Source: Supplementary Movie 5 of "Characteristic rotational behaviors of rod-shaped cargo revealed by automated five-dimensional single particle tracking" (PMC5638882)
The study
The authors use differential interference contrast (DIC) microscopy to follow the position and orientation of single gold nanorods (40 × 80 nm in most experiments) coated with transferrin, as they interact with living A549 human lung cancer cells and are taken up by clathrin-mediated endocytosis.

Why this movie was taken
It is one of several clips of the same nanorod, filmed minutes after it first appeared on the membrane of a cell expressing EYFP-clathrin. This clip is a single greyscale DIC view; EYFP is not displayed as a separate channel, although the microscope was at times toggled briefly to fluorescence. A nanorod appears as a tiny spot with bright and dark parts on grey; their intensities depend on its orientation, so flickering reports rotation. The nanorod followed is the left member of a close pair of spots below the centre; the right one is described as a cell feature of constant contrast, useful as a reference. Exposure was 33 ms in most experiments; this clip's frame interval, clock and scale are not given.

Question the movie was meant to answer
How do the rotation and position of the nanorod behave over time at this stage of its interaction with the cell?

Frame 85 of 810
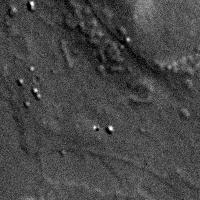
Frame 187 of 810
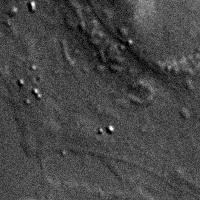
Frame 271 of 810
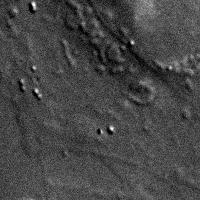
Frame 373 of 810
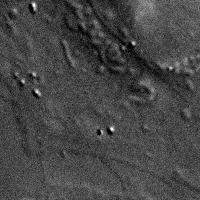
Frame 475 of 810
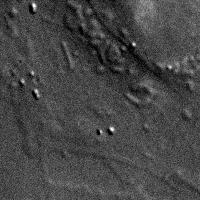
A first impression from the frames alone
The pause during release resembles the calm orientation before the hold. Seen in frames: before the tight hold (about 53-117) the rod sits as a bright part on the side away from its neighbour with a dark part toward it (e.g. frames 85, 93). During the hold the order is the opposite. When the hold breaks, the rod does not go straight to free swivelling. It pauses at about 627-647 with the same bright-outside, dark-inside order as before (frame 647), and that order shows again briefly at 809. Inference: the attachment may have a few favoured states (loose swivel, partly held, tightly held), with release passing back through the partly held state. Recurrence of an earlier orientation would suggest an anchor on the membrane that survives both entry to and exit from the hold, which fits receptor bonds better than complete loss of the anchoring site. DIC contrast does not give a unique angle, so the match may be only apparent.

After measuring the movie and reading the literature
Rod pause after release is probably coincidence
In the one release filmed, a gold nanorod on a human cell briefly (about 0.4 s) showed the same bright-left, dark-right image as before its long hold, but the image also appears during later tumbling and the rod was then about a third of a micrometre from its earlier place, so the match does not show a surviving membrane anchor.

Two tests would settle this and could not be run: true azimuth and tilt for each frame, and repeats over many releases. Everything below rests on one rod and one release.

A transferrin-coated gold nanorod on an A549 cell rotates, is held still for many seconds, then is released. The first reader noticed that shortly after release it pauses with the same image as before the hold, and suggested a membrane anchor that survives both transitions.

The image match is real. Bright-left/dark-right order fills 13 of 13 kept frames from 93 to 117, none of the 235 from 157 to 625, and 7 of 7 from 635 to 647. The mean images correlate at 0.935. But the earlier phase is mixed before frame 73, and release goes first to a wholly bright rod (627-633). From 635 to 647 the dark lobe deepens, so this is a slow turn of about 0.4 s, not a fixed pose.

The anchor reading is not supported. After the pause, 19 of 21 two-lobed frames show the same order, and isolated swivelling frames match the earlier image as well as the pause does. With the same template, the rod in the second pause lies 3.6 pixels, about 0.35 micrometres, from its first place relative to its neighbour, while nine surrounding features moved less. A fixed site is therefore unlikely; an attachment that travelled with the rod is not excluded.

Some measurements go against plain coincidence. The seven-frame dwell is the longest after release, with five and four next; a rough post hoc estimate puts it near 5%, so the first reader's refutation is not clearly met. In Movies 3, 4 and 6 the same rod shows bright-left in only 9 of 150, 19 of 112 and 8 of 76 frames, with few close matches. Its dominance after release could thus be a genuine tilt bias.

The optics still make coincidence easy. On the authors' rotating stage a rod gives a few broad patterns, repeating every 180 degrees. Movie 3 contains dwells as long before any hold. Focus also stepped at release, which weakens fine comparisons.

The paper plots these intensities in Fig. 3f and describes sudden recovery. By its timing, frames 93-117 already lie in its quiet period (inference), and it proposes transient multi-site tethering, but does not discuss lobe order. Angular caging of nanorods on plasma membrane is published.

Most likely this is intermittent rotation through a common image class (about 70%); gradual release or tilt bias is the main rival (about 20%).

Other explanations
1. Fixed membrane anchor surviving entry and exit (first reader), about 5%. For: 0.935 image match, first dwell after release. Against: different place in the 1 event; wholly bright for 4 kept frames first; order recurs throughout swivelling.
2. Rod still partly tethered or wrapped, so release is gradual, or a biased tilt of the released complex, about 20%. For: slow drift 635-647 before fast flicker; 19/21 bias; bright-left rarer in other movies. Against: one event; marginal dwell; no angles.
3. Focus or optics create the order, about 5%. For: focus steps at release and near 81-85. Against: the order did not flip at the steps near 221-229 and 593-599; the neighbour kept its order; focus is unlikely to turn an all-dark rod all-bright.

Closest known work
Nearest: PMC5638882 (source, opened): same rod and clip; reports rotation-quiet-rotation in >100 events and dynamic multi-point binding. Left as new: only that the lobe order before the hold recurs after release, in 1 event, without a shown meaning.
PMC8975244 (opened, passages): gold nanorods on vesicle and cultured-cell membranes, angular caging beyond 10 ms on plasma membrane; no endocytic hold or release.
PMC9841004 (opened, passages): rotation of small gold nanorods during uptake; no recurring orientation in the passages read.
Searches found no paper on orientation memory across vesicle scission; openly licensed part only.

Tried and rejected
- First extraction used windows centred too low and mixed in the neighbour; redone.
- Tile phase correlation failed (software error); replaced by feature matching.
- Centroid lobe angle failed for wholly bright frames; peak-position order used.
- Azimuth and tilt not computed: display contrast is rescaled, pixels reach 0 and 255, and the authors' intensity equations do not distinguish quadrants.
- No permutation test or simulation of dwell was run; the 5% figure is a hand estimate.
- Movie 10 (split image) and Movie 2 viewed, not scored.

